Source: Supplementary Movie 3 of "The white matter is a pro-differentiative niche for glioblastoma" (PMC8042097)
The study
The authors inject GFP-labelled G144 cells, a patient-derived human glioma stem cell line, into the brains of immunocompromised mice, and ask how the surrounding brain tissue affects the fate, division and movement of the tumour cells.

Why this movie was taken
It belongs to a test of how stable the state of tumour cells is once they are taken out of the brain. Tumours were dissected and dissociated, and GFP+ cells carrying O4, a surface marker of pre-oligodendrocytes, were sorted by FACS; the movie description gives the corpus callosum, a white matter tract, as their source. They were seeded straight away in serum-free stem cell medium with the mitogens EGF and FGF and filmed by time-lapse; the description gives 7 days of culture. It is one of two example movies. The view is a single greyscale panel that looks like transmitted light, with no fluorescence channel visible. No clock or scale bar is visible in the frames seen, and the frame interval is not given.

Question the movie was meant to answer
What do the shape and division of sorted O4+ tumour cells do over time in stem cell medium, away from the brain?

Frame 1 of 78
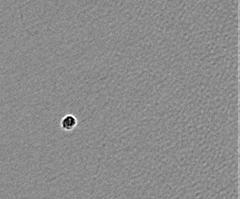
The system is a single human glioma stem-like cell, taken from a mouse brain tumour and now deprived of the tissue that had shaped it. In white matter, this G144-derived cell had reached a pre-oligodendrocyte-like state, marked by O4, an antibody that recognises sulfatide and related lipids on the surface of late oligodendrocyte progenitors and immature oligodendrocytes. In normal development, cells at this stage slow or stop dividing and grow branched processes in preparation for myelination. EGF and FGF push the other way: through receptor tyrosine kinases and MAPK/PI3K signalling they sustain proliferation and the progenitor state. The experiment therefore asks whether the differentiated-like state holds once axons, myelin and other brain cues are gone, or whether the cell reverts and re-enters the cycle.

At present the cell is round and compact, with no visible processes, and its bright rim in transmitted light suggests it stands tall and has barely spread. Dissociation and sorting probably sheared off any branches it had, and it has yet to build new adhesions, so this shape says little about its identity. Rounding for mitosis is possible but less likely so soon after plating. No neighbour lies in view, so any cells that appear nearby can be checked against this one as a possible founder.

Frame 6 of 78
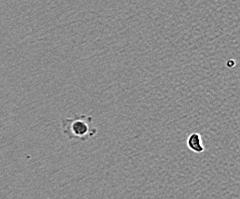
The cell has attached and is rebuilding a multipolar shape, sending out short, thin processes in all directions. One extends first, others soon follow, and by now a ring of fine tips and small dark swellings surrounds a round soma that has become somewhat paler. This probably reflects actin-driven protrusion on new adhesions, with a thin lamella between tips as another possibility. Radial outgrowth without a dominant leading process fits a pre-oligodendrocyte-like cell, but any spreading cell can pass through such a stage, so it is not yet proof that the state persists. The recovery argues that the initial roundness came from dissociation, not mitosis, and no division has occurred.

The crescent-shaped cell appears only in the latest frame, well away from the first and with no split before it, so it entered from outside, by crawling or drifting, and is not a daughter. The small round body that shifts widely between frames is probably floating debris.

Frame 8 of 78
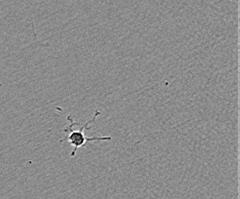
The cell has replaced its broad spreading edge with a few discrete, longer processes. It first held a nearly continuous scalloped margin along one side of a slightly flattened soma, which supports a thin lamella between the early tips. Within one further frame that margin was gone, and thin arms radiated instead, the longest straight and well over a soma diameter long, others kinked or apparently forked with swollen ends. Probably the lamella retracted between stable adhesions while microtubules entered the surviving protrusions and growth-cone-like tips pulled outward; some arms may be retraction fibres left as the edge withdrew.

The soma became compact again but stayed single and shifted by less than its own diameter, so the cell is remodelling rather than migrating or dividing. The branched shape fits the pre-oligodendrocyte-like state better than before, though O4 itself is not seen here.

The crescent-shaped cell disappeared within one frame, so it was probably floating or loosely attached rather than crawling.

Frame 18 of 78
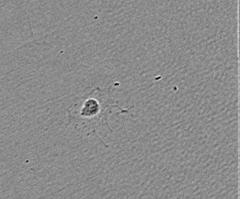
The cell alternates between moving and branching, and has now returned to a branched, mostly stationary state. It first translocated by about one and a half soma diameters while still bearing several processes, well beyond any movement of the fixed debris. It then polarised: one long process came to dominate as the others thinned, and at its base the soma tapered and advanced roughly another diameter. This resembles the stop-and-go movement of oligodendrocyte progenitors, in which adhesions at the leading process probably anchor actomyosin traction on the soma.

The dominant process then shortened and withdrew, leaving a small dark particle where its tip had been, perhaps a shed fragment of the tip. Several fainter, bent or forked arms replaced it on most sides, while the soma became larger, paler and more granular. Probably the soma has flattened as adhesion strengthened, though growth under EGF and FGF may contribute. The earlier "not migrating" reading therefore held only for that interval.

The fine arbor fits a pre-oligodendrocyte-like state, but motility is more typical of earlier progenitors, so shape alone does not settle identity. The soma remains single, with no division.

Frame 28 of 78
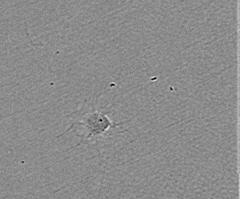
The cell now flattens strongly and then moves again, still without dividing. At first the soma stayed compact with a bright rim, tapering on one side. It then widened, briefly looked lobed, and became pale and grainy with a ragged, spiky edge as the rim faded. The lobes merged again without separating, so this was not cytokinesis. Wider adhesion and cortical actin spreading probably lowered the cell; the flattening inferred earlier had only begun.

Judged against nearby debris, the soma barely moved during this spreading, then advanced a little under one diameter late in the interval. It moved toward a thicker, curved process that had appeared on that side, ending near its base, while thin processes extended behind. This again suggests process-led traction, with the rear arms perhaps retraction fibres.

A dark dot stands out within the thinning soma, possibly a nucleolus or a dense inclusion. Flattening shows good adhesion, but a larger, less finely branched cell is weaker evidence for a stable pre-oligodendrocyte-like state.

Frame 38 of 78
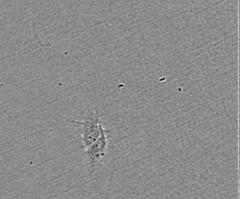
The cell has divided for the first time, so it had entered or kept moving through the cell cycle, as EGF and FGF would favour. It first crawled a little over one soma diameter, trailing fine fibres, while staying flat. It then contracted and pulled in its margin, and within one further frame rounded into a compact, bright-rimmed sphere, shifting partly back along its path. A pale bar inside may be the chromosomes aligned at metaphase. In other cells such rounding combines focal-adhesion disassembly, cortical actomyosin tension and osmotic swelling, and makes room for the spindle (PMC7423972); the short stubs beside it are probably retraction fibres.

One frame later two bodies already lay side by side, one still compact and the other spreading, and in the next both were flat along a bright boundary, evidence of cytokinesis rather than simple detachment. The daughters therefore left mitosis slightly out of step. They respread quickly, narrowed together and now form one elongated, granular patch, probably closely apposed or overlapping. Several dark dots could be nucleoli re-formed in two nuclei, or inclusions.

Division shows that O4-sorted origin did not mean permanent cell-cycle exit, but not that O4 identity was lost.

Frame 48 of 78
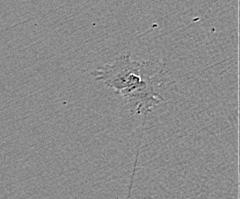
The two daughters stay in contact and keep remodelling each other's edges, without dispersing or clearly dividing again. At first they contracted into a compact, bright-edged mass that briefly resolved into two adjoining bodies, which supports the earlier overlap reading. They then put out several short, forked processes and one long arm, before stretching into a long granular strip with a thin sheet at one end. Now a thick, ridged body sits within a broad, streaked lamella beside a flatter patch, probably one daughter each, though their borders cannot be traced.

The whole field jumped partway through, but against fixed debris the pair moved only a little over one soma diameter and largely returned. Such shuttling suggests competing protrusions, perhaps Rac-driven sheets opposed by Rho-driven contraction, without stable polarity. The straight line beside the pair is a scratch in the substrate rather than a retraction fibre, because it was already there before the founder had reached this ground.

Broad sheets now often replace the fine arbor, weakening the shape evidence for a pre-oligodendrocyte-like state, although forked processes still recur.

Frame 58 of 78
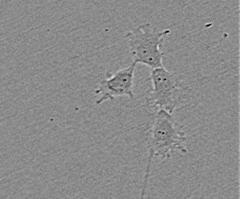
Both daughters have now divided almost in step, turning one O4-sorted founder into a clone of four. The two flat sisters rounded into touching bright-rimmed spheres within one frame, one with a pale bar that is probably an edge-on metaphase plate. A spiky, granular mass followed, and one frame after that four flat territories were already outlined by bright borders, with none entering from outside; they then separated into four distinct cells. Cytokinesis itself falls between frames. Such synchrony suggests that the sisters inherited similar cell-cycle timing. This division came about 17 frames after the first, whereas the first took about 33 frames from the start of filming, consistent with a recovery lag and then cycling sustained by EGF and FGF.

Most cells show two or three sharp dark dots in a paler nuclear area, supporting the earlier nucleolus reading; prominent nucleoli fit active ribosome production. The cells then crawled apart but kept or remade thin contacts, with smooth concave edges that suggest tension. They are now broad and polygonal with short, blunt processes. Together with repeated division, this argues against a stable pre-oligodendrocyte-like state, although O4 loss remains unseen.

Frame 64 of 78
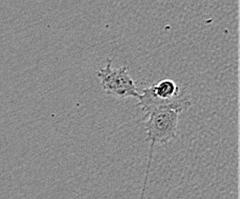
The four-cell clone stays in contact, and one member has now abruptly rounded, probably to enter mitosis. The middle cell first spread a thin lamella into the gap between the sisters, closing it within two frames. Bright arcs then shifted along the cell borders, probably ruffled or lifted edges where neighbours push or overlap. The left-hand cell repeatedly contracted into a granular patch and respread, again suggesting competing protrusion and contraction.

In a single frame, the upper cell's territory emptied and a compact, bright-rimmed sphere appeared beside a flat sheet, within half a soma diameter of where the middle cell's nucleolus-like dots had been. That place favours the middle cell rounding where it lay while the upper one withdrew, but the upper cell may instead have rounded and retracted onto its sister. Only three bodies are distinct, so a cell may lie hidden beneath the sphere. Detachment or early death remains possible until daughters appear.

The paired dark dots persisted in the flat cells, favouring nucleoli. The dark tip that seemed attached to the upper cell stayed behind because it is a particle that has lain on the substrate since the founder was a single cell; the upper cell had only touched it.

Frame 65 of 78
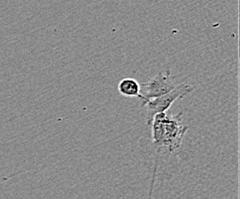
The clone keeps cycling, with cells probably entering mitosis one after another. Measured against fixed debris, the new bright-rimmed sphere sits almost exactly where the left-hand cell had lain spread, so that cell has probably rounded in place. A thin tether still runs to its former contact with its neighbours, as expected of a process or retraction fibre left during rounding. No metaphase plate is clear, so detachment or early death remains possible.

The previous sphere has gone, and two flat, dotted sheets now meet near its site. They may be its daughters, which would confirm mitosis, or one respread cell plus the hidden cell suspected earlier. Four bodies are visible, so the count cannot decide.

The lower cell has contracted into a ridged, granular mass with a smooth, bright edge, probably through actomyosin tension. A similar spiky, granular mass appeared just after the two sisters divided, so this cell may instead be respreading from a division that fell between frames. No sphere was caught here, which leaves both readings open.

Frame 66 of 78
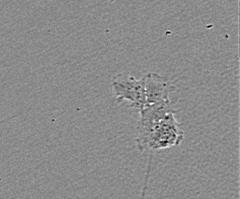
The rounded left-hand cell has survived and respread within one frame. After allowing for the field shift, a flat, granular sheet covers the sphere's former site and reaches the upper cell, meeting it along a beaded, bright border. This makes early death unlikely and fits mitotic exit, when falling Cdk1 activity lets adhesions re-form. It does not prove division: the sheet holds several dark dots, possibly nucleoli of two nuclei, but no border splits it. Only four territories can be traced, where a completed division should give five, so a brief rounding and reattachment remains possible.

The middle cell has withdrawn its long outer arm and now appears as a thin, ill-defined sheet between its neighbours. The lower cell stays contracted and coarsely granular, but its taut, bright edge has moved to the opposite flank, while a faint lamella, probably its own or the middle cell's, spreads where the edge had been. Contraction there is therefore shifting rather than over, and a division missed between frames remains possible. The clone remains broad and adherent, without the early fine arbor.

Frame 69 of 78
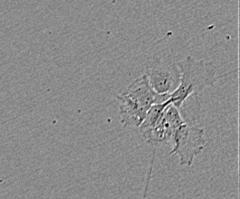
The clone now appears to hold at least five cells, so at least one of the recent roundings was probably a true division. Paired dark dots, probably nucleoli, mark separate territories in the upper cell, the left cell, a narrow right-hand cell and two bodies in the middle. No cell entered from outside and no new sphere formed, so the four territories counted at frame 66 were probably an undercount hidden by overlap. The thin, ragged sheet at the lower right may be a sixth cell or only a neighbour's lamella.

The cells first drew together from a chain into a cluster, then spread outward. The upper cell widened from a wedge to a rounded front, while sharp, bright-edged borders formed around it. These probably mark lifted or overlapping margins under actomyosin tension, where spreading neighbours compete for space.

A dark body, larger than the nucleolar dots when it first appeared at frame 67, arose where the lower cell's granular mass had been and persists close to that place. It may be a vacuole, engulfed debris or material condensed during that contraction. The cells remain broad and polygonal, without the early fine arbor.

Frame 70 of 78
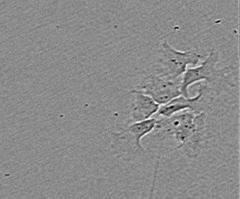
The clone rearranges from a compact cluster into a stretched, branching network, and probably now holds about seven cells. Separate sets of dark dots, likely nucleoli, mark two territories at the upper end, a broad cell below them, one to its left, a narrow spindle at the centre, another narrow cell at the lower left and the flat sheet with the large dark body. No rounded cell or cleavage appears, so spreading may simply have uncovered overlapped daughters. The two roundings seen earlier could raise four cells only to six, so seven would need a third division that fell between frames; the former lower cell, which turned granular and ridged without being caught as a sphere, is the likeliest candidate. The borders, and so the count, remain uncertain.

The ragged lower-right sheet has withdrawn or been drawn inward, while the upper end has advanced outward relative to fixed debris. Bright borders now link the cells, and smooth concave edges bound open spaces beside them, one almost circular. Such arcs probably form where actomyosin tension pulls free margins inward between fixed adhesions. The narrow cells look squeezed by neighbours rather than re-branched, so they do not restore the early arbor.

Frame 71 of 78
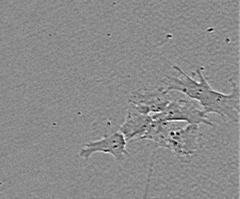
The clone begins to disperse: cells at opposite ends pull outward while the middle flattens, probably as protrusive traction overcomes cohesion between sisters. Measured against fixed debris, the lower-left cell has advanced roughly one cell length from the cluster, with two blunt outer processes, concave flanks and a bright rear edge where it still meets its neighbour. The upper end has retreated from its earlier front and shifted toward the right, perhaps guided by contact with neighbours. Straight, tapered arms extend back toward its former territory, probably trailing processes or retraction fibres, while a faint fan spreads on the far side.

Most bright borders and the near-circular arc have gone. The central spindle has probably respread, supporting compression rather than a lasting shape change. About six or seven cells remain plausible, with no rounding or cleavage visible. Two dots of similar size now lie near where the large dark body was; they may be that body beside a nucleolus, or the pair of nucleoli already seen in this sheet, so they are not good evidence that it split. The outer cells' few coarse processes suit motility and do not restore the early fine arbor.

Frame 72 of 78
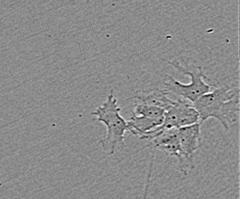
The clone stays loosely joined and shifts from one-way dispersal to local reorientation. The lower-left cell has abandoned its outward course: both blunt processes have gone, and its soma has moved roughly one soma length along the flank of the cluster. A spiky front now points about a right angle from the former processes, with a thin sheet opposite. It has probably lost its old leading adhesions and re-polarised its actin, while a thin strand still links it to the cluster.

A bright border now separates the two sets of nucleolus-like dots at the upper end, supporting two cells there. One trailing arm has become a hooked process around a rounded, concave edge, probably a free margin under tension between adhesions. Sharper borders in the middle suggest that sisters again press or overlap. The lower sheet holds separate dot groups with a faint line between them, so seven or eight cells are plausible; eight would complete a third round. No rounding or cleavage is visible.

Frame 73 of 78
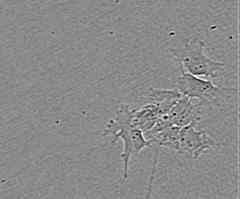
The clone is pulling in different directions while its middle stays crowded, so contact restrains the sisters without aligning their movement. Relative to fixed debris, the uppermost cell has advanced outward by roughly one soma length, and its lower neighbour has followed more slowly. The bright border between them remains, now partly doubled, probably where margins lift or overlap under tension. The hooked edge has disappeared and the neighbour's broad outer fan has largely withdrawn, so both were transient.

The lower-left cell has reversed again. Its nucleolus-like dots have moved back toward the cluster, its spiky front has shrunk to remnants, and a long tapered arm now points away from its neighbours, either a new process or a drawn-out tail. In the middle, long borders have broken into short ridges, probably overlapping lamellae. The lower-right cell has lost its downward tail and spread sideways with blunt arms.

No rounding or cleavage is visible, and the crowded centre leaves eight cells unconfirmed. One long arm does not restore the early arbor.

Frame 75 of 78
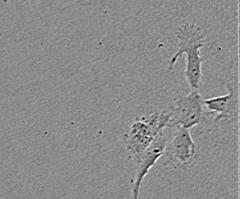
The clone opens from a crowded patch into a branching chain as sisters pull outward in different directions while keeping narrow contacts. Relative to fixed debris, the uppermost cell's nucleolus-like dots moved little, but it stretched into a column with a wide, spiky fan at its outer end. The fan is probably a lamellipodium ribbed by actin bundles, with polarised protrusion running ahead of the cell body. Its neighbour separated from it and moved sideways, while a middle cell advanced between them and flattened into a sheet.

A long, curved process now runs out of view where the straight fibre lay, suggesting contact guidance. Its owner may be the lower-left cell or a middle cell carrying the large dark body.

Another cell has contracted into a coarse granular mass without a clear bright rim; contraction, mitotic entry and early damage all remain possible. About six bodies are distinct, so eight remains unconfirmed. These coarse, motile shapes do not restore the early fine arbor.

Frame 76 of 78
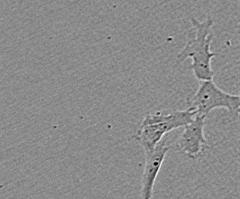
The clone stretches further into a chain as its lower cell moves away along its own long process. Relative to fixed debris, the large dark body and nearby dots have slid outward by most of a soma length while the process holds its line, so the body has followed a leading arm already in place, probably through actomyosin pulling against adhesions farther out. The dark body therefore sits in this process's owner.

The coarse granular mass has respread into a ridged wedge, which makes the contraction transient and argues against early death; no mitotic sphere or new daughters support division. The uppermost cell's nucleolus-like dots stayed in place while its broad fan collapsed into a few forked spikes, so that protrusion did not advance the body. The middle cell's dots moved toward it, and smooth concave edges now suggest tension across the remaining contacts.

About six bodies are distinct, and one at the field edge may be leaving view, so eight stays unconfirmed.

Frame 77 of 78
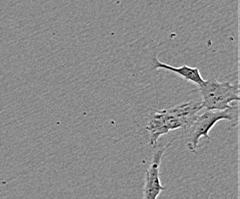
The uppermost cell has abruptly re-polarised, swapping its forked outward spikes for a narrow, two-ended shape aimed to one side. Relative to fixed debris, its soma has shifted by about one soma length, one long process leads away, and a short rear end still touches the middle cell. The bright rim suggests a taller, contracted soma, probably from Rho-driven retraction after the old outer adhesions failed. In its former territory, one long-fixed particle now appears to lie about three quarters of a soma length nearer the clone and turned on its side, while the particles on either flank have not moved. The retracting margin probably dragged it, which would be a direct sign of inward pulling.

The middle cell's dots hardly moved, but it relaxed into a spiky sheet. The lower-right cell gained a thick concave margin between two arms, probably a free edge under tension. The lower cell's dark body slid farther outward as its process broadened around it, and only a faint tail now reaches toward the ridged wedge, so that contact is nearly lost.

No rounding or cleavage is visible, with about five bodies distinct. The spindle shape could suit a motile progenitor-like cell, but is not the early fine arbor.

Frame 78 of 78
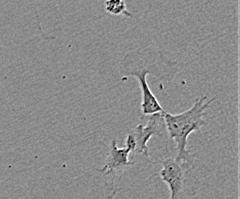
The clone keeps dispersing while its sisters re-polarise independently, each still tethered by narrow contacts. Relative to fixed debris, the uppermost cell's soma has moved less than its own length, but its leading process has swung to a new heading, so polarity again changes faster than the body travels. A bright, continuous concave edge now runs from it along the middle cell, which has fanned outward with long spikes; actomyosin tension probably spans their contact.

The ridged wedge has given way to a compact, spiky cell joined by a narrow neck to a smaller dotted body, with a thin sheet beside them. This may be overlapped sisters pulling apart, a lobed cell or a recent division. A large field shift carried the lower cell out of view. It also exposed ground beyond the clone's right flank, which is empty, so the right-hand cell seen three frames earlier has not simply crawled off that side and probably lies within or beneath the fanned sheet. The same shift revealed the round, granular body at the edge, possibly dying or a small cluster, of unknown lineage.

Eight cells remain unconfirmed. Overall, an O4-sorted founder divided repeatedly and became broad, motile and variable in shape, which argues against a fixed post-mitotic state, though O4 loss was never tested here.

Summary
A single O4-sorted glioma cell, freed from white matter and exposed to EGF and FGF, re-attached, remodelled its cytoskeleton, divided and founded a small motile clone. It began round (frame 1), then grew fine radial processes (frames 6–8), alternated between branching and process-led movement (frames 8–18), and flattened (frame 28). It divided at frames 33–34. Its two daughters stayed in contact, then rounded together at frame 50 and gave four cells by frames 52–53. Further rounding at frames 64–65 was followed by at least five cells at frame 69 and probably seven at frame 70; seven would need one more division, not caught between frames. From frame 71 the sisters dispersed into a loose chain, re-polarising repeatedly while narrow contacts persisted, probably through protrusive traction opposed by actomyosin tension. Overlap, and later a cell out of view, left eight unconfirmed. The frame interval is not given. If 78 frames evenly span seven days, each is roughly two hours, placing the first division at about 3 days, the second about 1.5 days later, and the next roundings about 1.3 days after that.

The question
This O4-sorted cell did not stay in a fixed, non-dividing state: it first rebuilt a finely branched shape, then flattened, divided and produced broad, polygonal or spindle-shaped motile descendants. The movie answers clearly for division in this lineage (frames 33–34 and 50–53, with an incomplete third round at 64–70). It answers partly for shape: the early arbor (frames 6–18) gave way to sheets and coarse processes (frames 28–78), but forked processes recurred. The companion movie shows a second founder doing much the same: it grew long processes, flattened, and divided at frames 29–30 and again at 41–42. Neither movie shows loss of O4 or identifies the final state, so reversion to a progenitor-like state is consistent but unproven. Mitogens are a plausible driver, since EGF with PDGF-AA keeps normal mouse progenitors O4-negative (PMC5387051). But two chosen examples cannot show how common this is, and without a brain-resident or mitogen-free comparison the cause cannot be assigned.

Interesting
1. The founder flattened and lost its fine arbor (by frame 28) before its first division, as did the companion founder. Shape change may therefore precede, rather than result from, division. The order is clear in both, but its meaning is uncertain, since adhesion alone could flatten a cell. Live O4 labelling with a FUCCI cell-cycle reporter, with and without EGF/FGF, would test this.

2. The first division came late (about 33 frames), and the sisters then divided nearly together after about 17. The companion clone shows the same pattern (about 29, then 12). This could reflect recovery from sorting or cell-cycle re-entry, followed by inherited timing. Confidence is moderate, with only two founders. Tracking many clones with a CDK2-activity reporter would separate quiescence exit from a slow cycle.

3. Late sisters kept narrow contacts with smooth concave edges while polarity turned faster than bodies moved (frames 72–78). The contacts may transmit tension and restrain dispersal. A substrate particle apparently dragged inward as the uppermost cell retracted (seen at frame 77) suggests that these cells pull on their surroundings, but tension across contacts is inferred. Laser-cutting contacts, traction-force microscopy, or blocking myosin or N-cadherin would test it.

